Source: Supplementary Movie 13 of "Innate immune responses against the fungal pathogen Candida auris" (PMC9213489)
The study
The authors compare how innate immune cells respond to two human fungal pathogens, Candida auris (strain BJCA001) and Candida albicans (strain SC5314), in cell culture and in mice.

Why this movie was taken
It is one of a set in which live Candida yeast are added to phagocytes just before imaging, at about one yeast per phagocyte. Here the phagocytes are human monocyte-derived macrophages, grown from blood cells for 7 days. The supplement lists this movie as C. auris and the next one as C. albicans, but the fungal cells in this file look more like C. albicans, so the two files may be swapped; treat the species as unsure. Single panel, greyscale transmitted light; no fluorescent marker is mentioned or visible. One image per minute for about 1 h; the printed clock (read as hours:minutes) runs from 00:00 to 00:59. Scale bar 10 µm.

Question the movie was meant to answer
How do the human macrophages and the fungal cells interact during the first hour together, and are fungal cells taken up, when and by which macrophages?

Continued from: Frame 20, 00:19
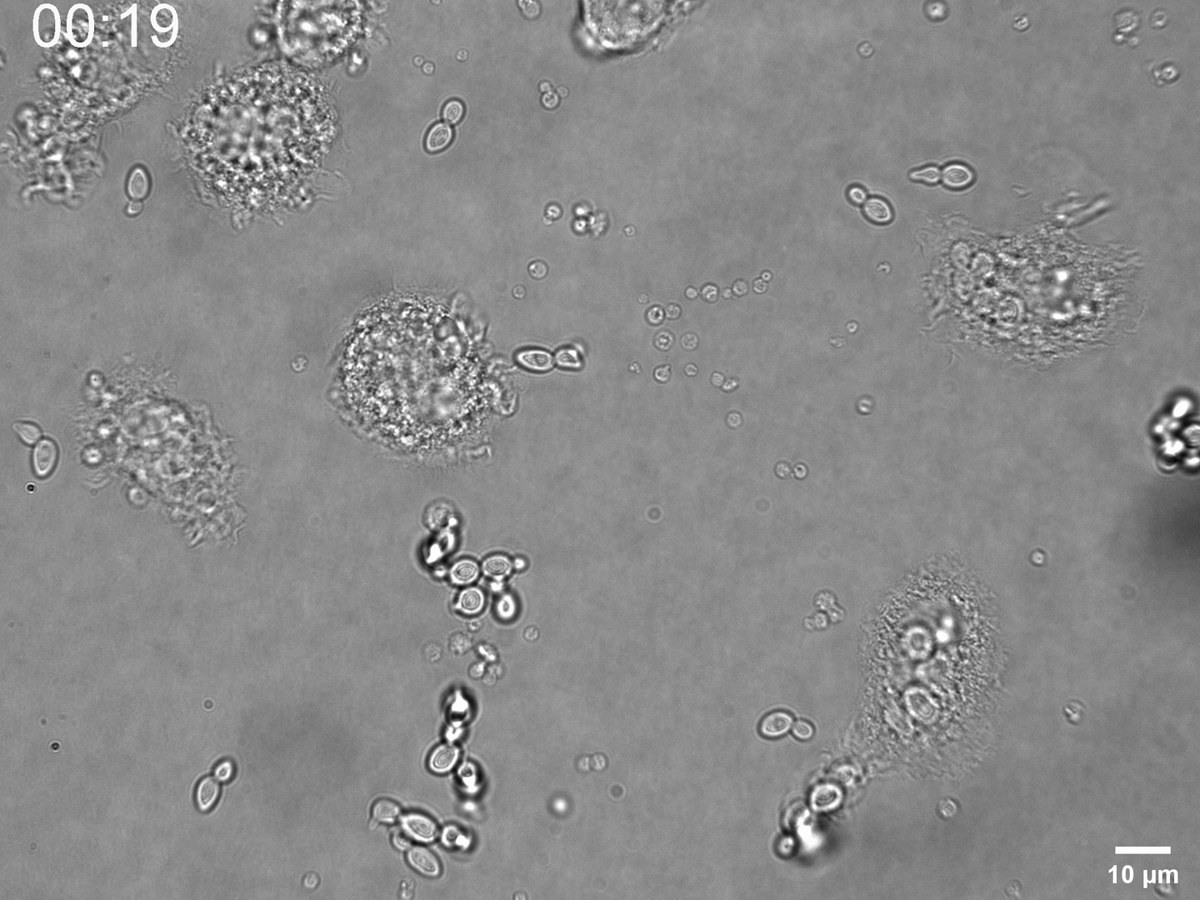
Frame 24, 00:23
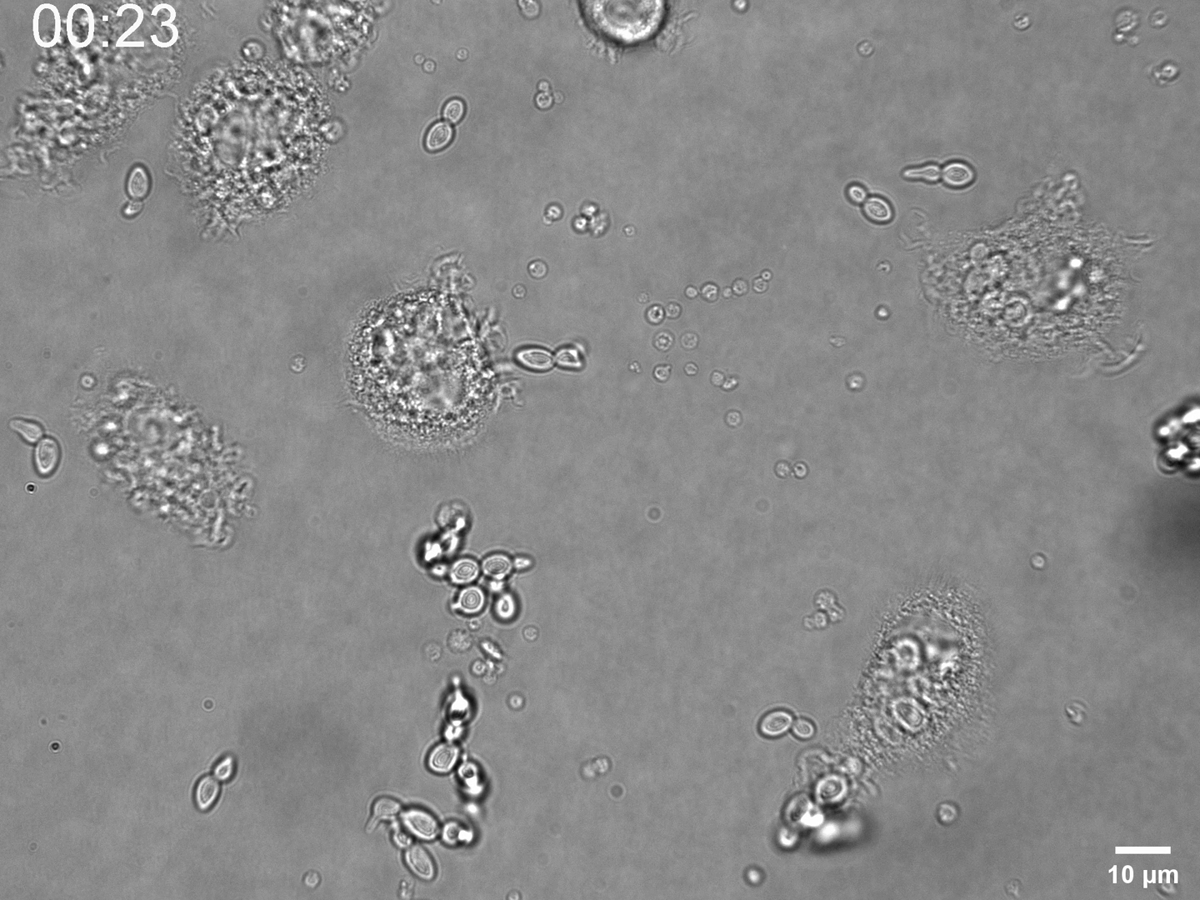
The free yeast keep growing in a polarised way while the macrophages keep collecting prey. The pointed bud of the pair above the macrophage that cleared the large group lengthens by a further 1.3 µm into a narrow projection. The slender tube in the free cluster at the bottom extends, and a yeast in the central cluster now adds one too. Several yeast doing this together supports early germ tubes, probably built by formin-nucleated actin cables carrying secretory vesicles to the tip. Known from other work, C. albicans makes germ tubes in warm serum, whereas C. auris grows as yeast or pseudohyphae and is not known for true hyphae (PMC6384714), so shape now favours C. albicans.

The lower macrophage shifts a few micrometres toward the raised chain as its rear draws in, carrying its cargo along. By 00:22–00:23, ruffles spread around the next yeast, whose sharp outline says it is not yet internalised.

The macrophage that cleared the large group extends fringes on several sides, one toward the free pairs. The central macrophage withdraws, then probes again; its target stays put.

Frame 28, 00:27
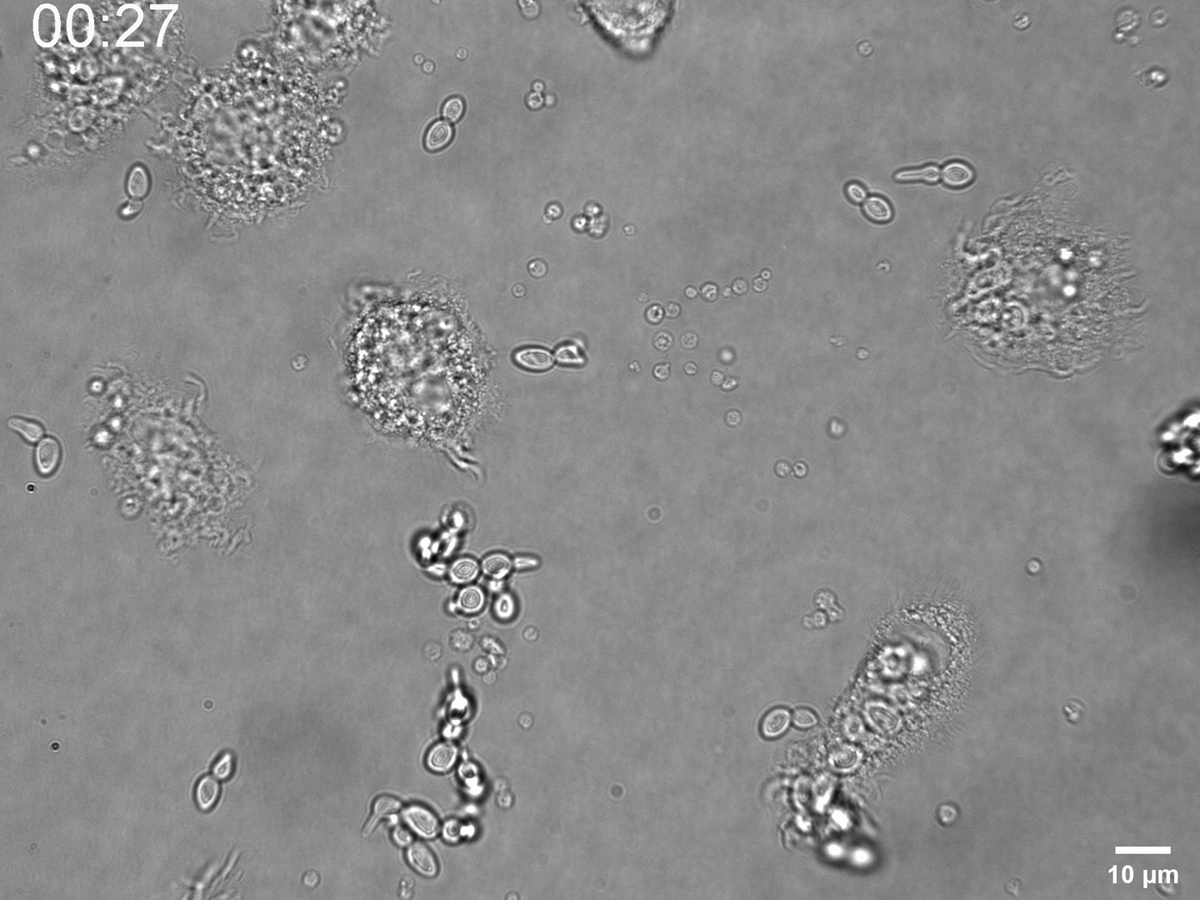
The lower macrophage works along the raised chain, reeling in its members one after another. The yeast that still had a sharp outline at 00:23 moves about 6 µm inward, mostly after 00:25, and now sits in line with the earlier captures as cytoplasm closes around it. The cell narrows and elongates along this axis while ruffles envelop the next yeast, so actin-driven wrapping at the front is probably coupled to myosin-driven traction. The outermost members remain above focus and are not yet internalised.

The free yeast keep elongating. The projection near the upper-right macrophage gains about 1.5 µm, and one in the central cluster about 1 µm, roughly 0.3–0.4 µm per minute, while staying narrow. Sustained tip growth strengthens the germ-tube reading, and with it C. albicans.

That upper-right macrophage retracts its margin about 5 µm from these free pairs, so its earlier fringe was not an approach. The central macrophage also leaves its pair and by 00:26 extends processes toward the cluster below, without touching it. Rounded profiles in the corner macrophage support its earlier uptake.

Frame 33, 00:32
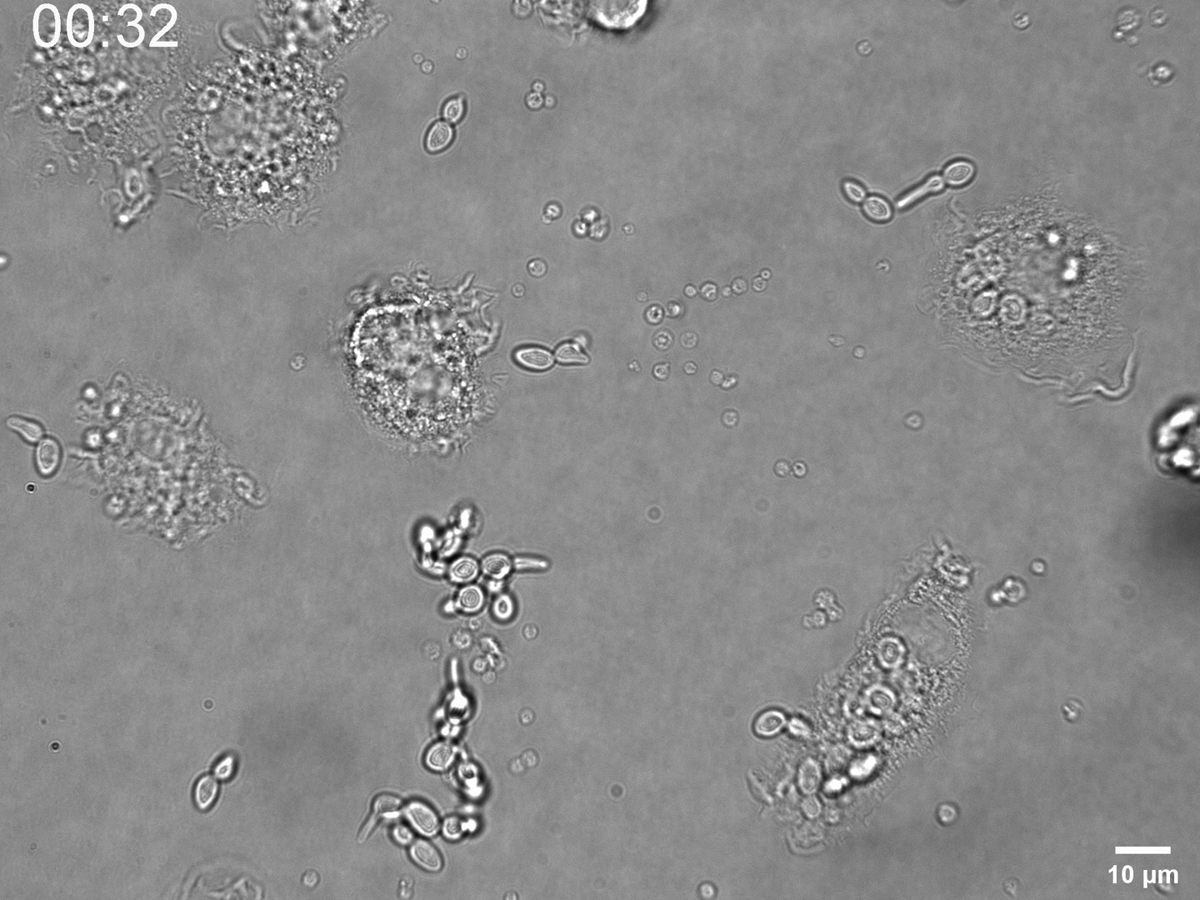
The lower macrophage is now drawing in the last raised members of its chain. They swing down and are pulled over its body, mostly after 00:30, while cytoplasm surrounds the yeast just ahead of them. These last members stay bright and out of focus, so they are held but not clearly engulfed. Earlier captures keep their crisp round outlines, with no visible digestion. By 00:31 the cell also pushes out a ruffle at its opposite end. The bright body over its nucleus slides off and separates, so it was probably surface-bound debris rather than cargo.

The corner macrophage makes a new capture: its ruffles extend from 00:29, and by 00:32 membrane wraps a budded pair that had been free, blurring its outline. Speed suggests a receptor-driven cup, though closure is unproven.

The upper-right macrophage respreads toward the germinating pair and unfurls a long fold elsewhere, without capture. That pair's tube lengthens by about 1 µm. Its tip swings 5–6 µm toward a neighbouring yeast within one minute at 00:30, just as the macrophage's ruffles reach beside it, so a brief tug is possible, though loose pairs also rotate freely. Tubes in the free clusters, far from any margin, lengthen too.

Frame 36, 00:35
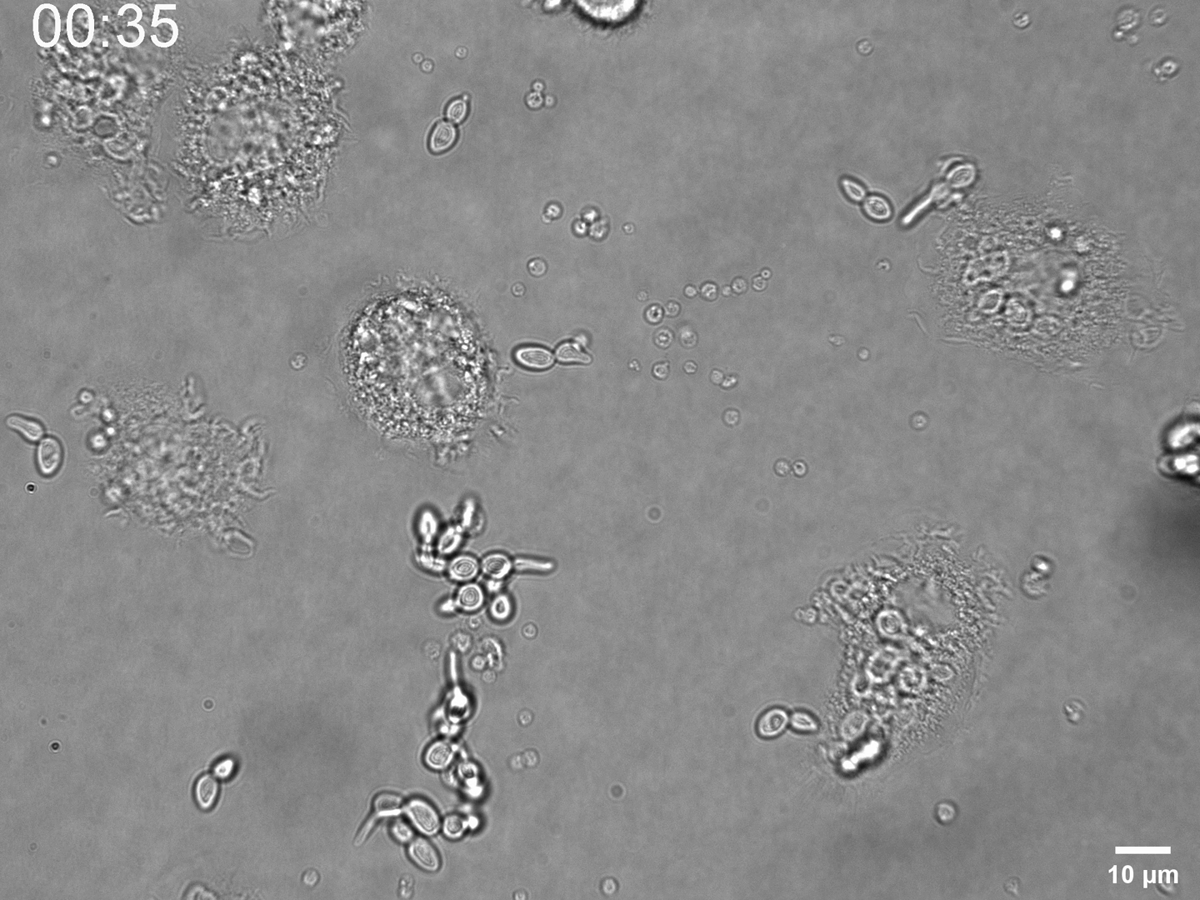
The lower macrophage switches from reaching along its chain to consolidating what it has taken. Between 00:33 and 00:34 it withdraws the ruffled front around its newest captures and spreads at the nuclear end, becoming broader, while its line of yeast packs into a tighter group beside the nucleus. Actomyosin contraction and inward transport of phagosomes probably drive this. The last raised pair turns but stays bright at the edge, so it is still only held; the nearby budded pair is left untouched.

The upper-right macrophage now engages the germinating pair. By 00:35 its membrane folds around the mother yeast and the tube tip swings about 3 µm, suggesting traction on a target that has already germinated. The tube still lies outside.

The corner macrophage hauls the mother yeast of its new pair about 6 µm inward between 00:32 and 00:35. It reappears as an oval profile inside the margin, which supports uptake, while ruffled membrane stays extended beyond it. The central macrophage pulls in its ruffles and rounds up beside its ungrasped pair, while the left macrophage's brief probe of another pair withdraws by 00:34.

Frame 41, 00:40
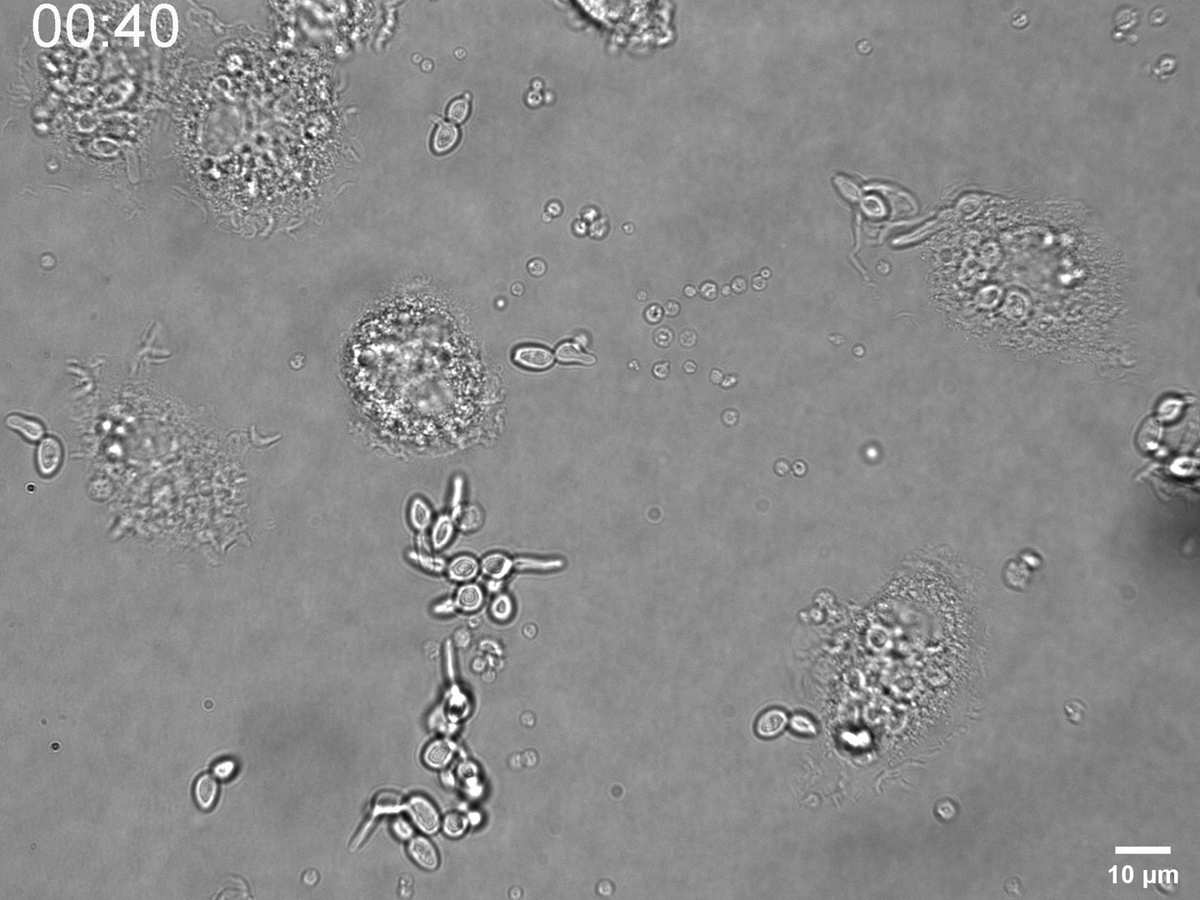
The upper-right macrophage extends its capture from one germinating yeast to the pair beside it. By 00:39 the mother yeast has been drawn down into the cell margin while its tube still projects outward, about 12–13 µm long. From 00:39 a membrane sheet appears along the tube and loops around the neighbouring pair; by 00:40 it has thickened, with a thin process trailing past it, a reach of nearly 20 µm. The pair has hardly moved, so this is outward protrusion, probably actin-driven, with the tube perhaps serving as a track. It is wrapping, not yet uptake.

Germination does not stop the corner macrophage either: by 00:39 a slender tube about 7 µm long runs from its latest capture through the thin cell margin. At the field edge, a macrophage ruffles beneath a raised yeast clump by 00:39–00:40 as the clump comes apart.

The lower macrophage tips its last raised pair on end and draws it inward a few micrometres by 00:38. The pair remains bright and above focus, so it is held rather than clearly internalised. The cell narrows, pushes a ruffled tail past the pair by 00:38, then spreads that membrane more broadly.

Free clusters keep germinating, with the clearest tube nearly 2 µm longer. The central macrophage stays compact, so uptake remains uneven between cells.

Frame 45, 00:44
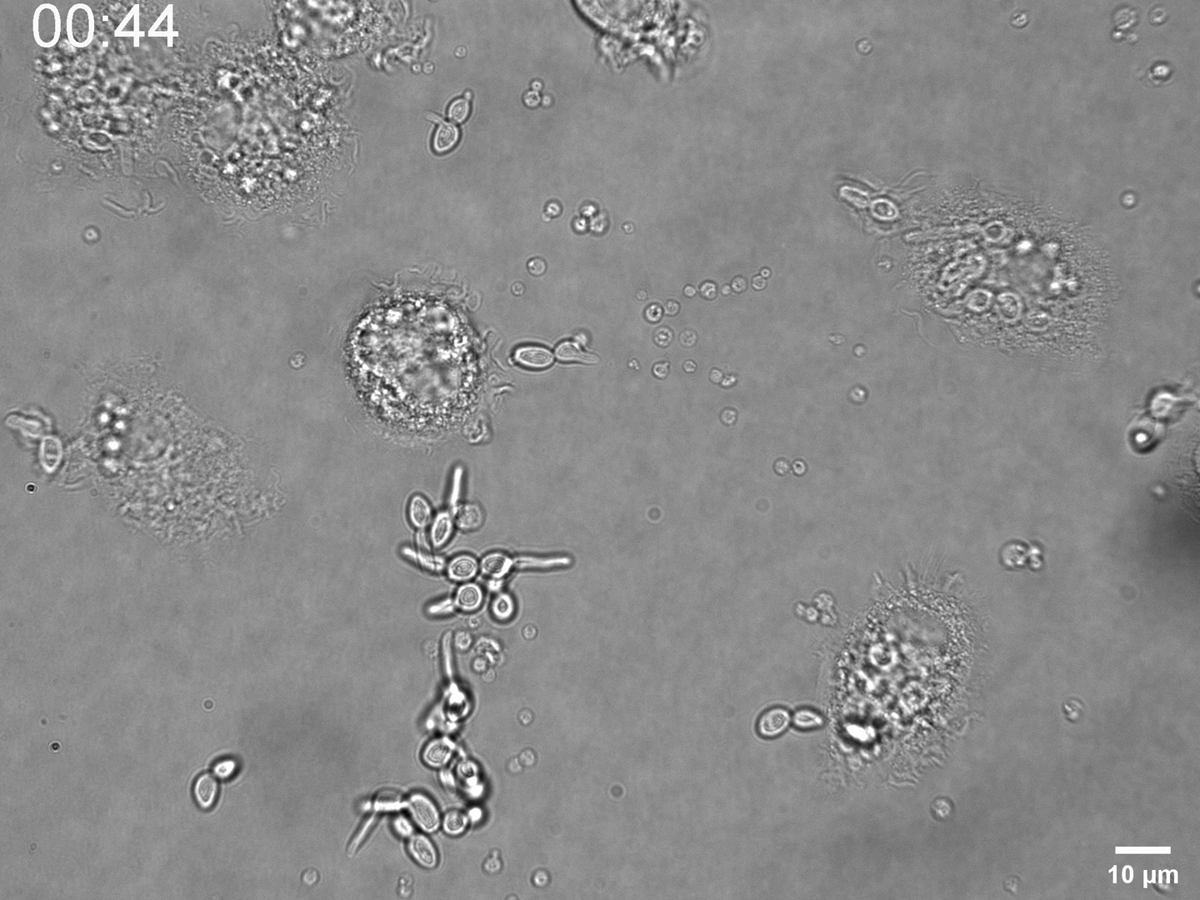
The upper-right macrophage is finishing uptake of the germinated yeast while still working on its neighbour. The tube that projected from its margin at 00:40 now lies within granular cytoplasm, near another elongated profile, so germination has not prevented engulfment, although sealing cannot be seen. The neighbouring pair keeps sharp outlines. Its large membrane loop gives way to thin processes by 00:43–00:44, so that wrap has not become uptake.

The left macrophage returns to the pair it dropped by 00:34. Its processes reach the pair around 00:42, then membrane ruffles around both yeast and blurs the farther one. The cell also extends its opposite end, so actin growth is not confined to prey. This is probably an early cup, with no inward pull yet. The macrophage at the field edge pulls part of its broken clump out of view between 00:41 and 00:44, so traction is under way there.

The central macrophage rounds up, then sends fresh ruffles toward its old target, which stays put. The lower macrophage narrows and keeps its bright last pair at the edge; the adjacent budded pair now abuts it. Free germ tubes lengthen by 1–2 µm, so growth continues outside the phagocytes.

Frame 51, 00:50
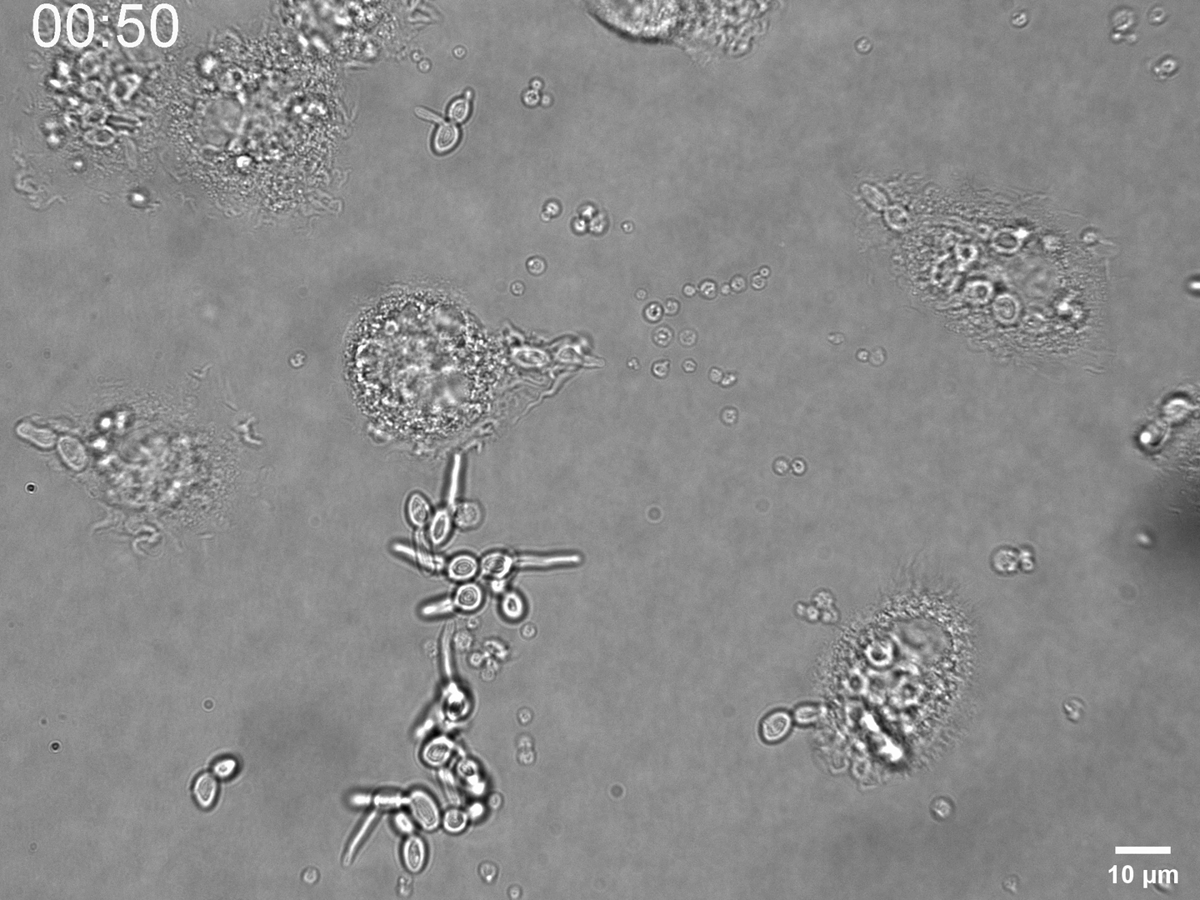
The central macrophage finally turns repeated probing into engulfment of its budded pair. Its processes broaden into a membrane contact by 00:46–00:47, and between 00:48 and 00:50 a ruffled sheet runs about 20 µm past the cell body, surrounding both yeast and the projecting tube. The pair has barely moved, so actin-driven protrusion probably dominates, with pulling yet to follow; closure is unproven. The earlier failures were therefore delay, not inability, perhaps because receptor engagement had to build up. On its lower side, a tube growing from the free cluster reaches the ruffled margin at 00:47–00:48, so fungal growth can itself create contact.

Traction is clearer elsewhere. The left macrophage draws its pair about 3–4 µm inward while retracting its opposite end, consistent with actomyosin contraction. The upper-right macrophage ruffles over its neighbouring pair from 00:46, then brings it about 3 µm inward as its margin spreads around it.

The lower macrophage swivels its last raised pair over its body, still bright and above focus. Its margin also overlaps the bud of the adjacent pair from 00:49, an early contact. Free germ tubes gain roughly 2 µm, further favouring C. albicans.

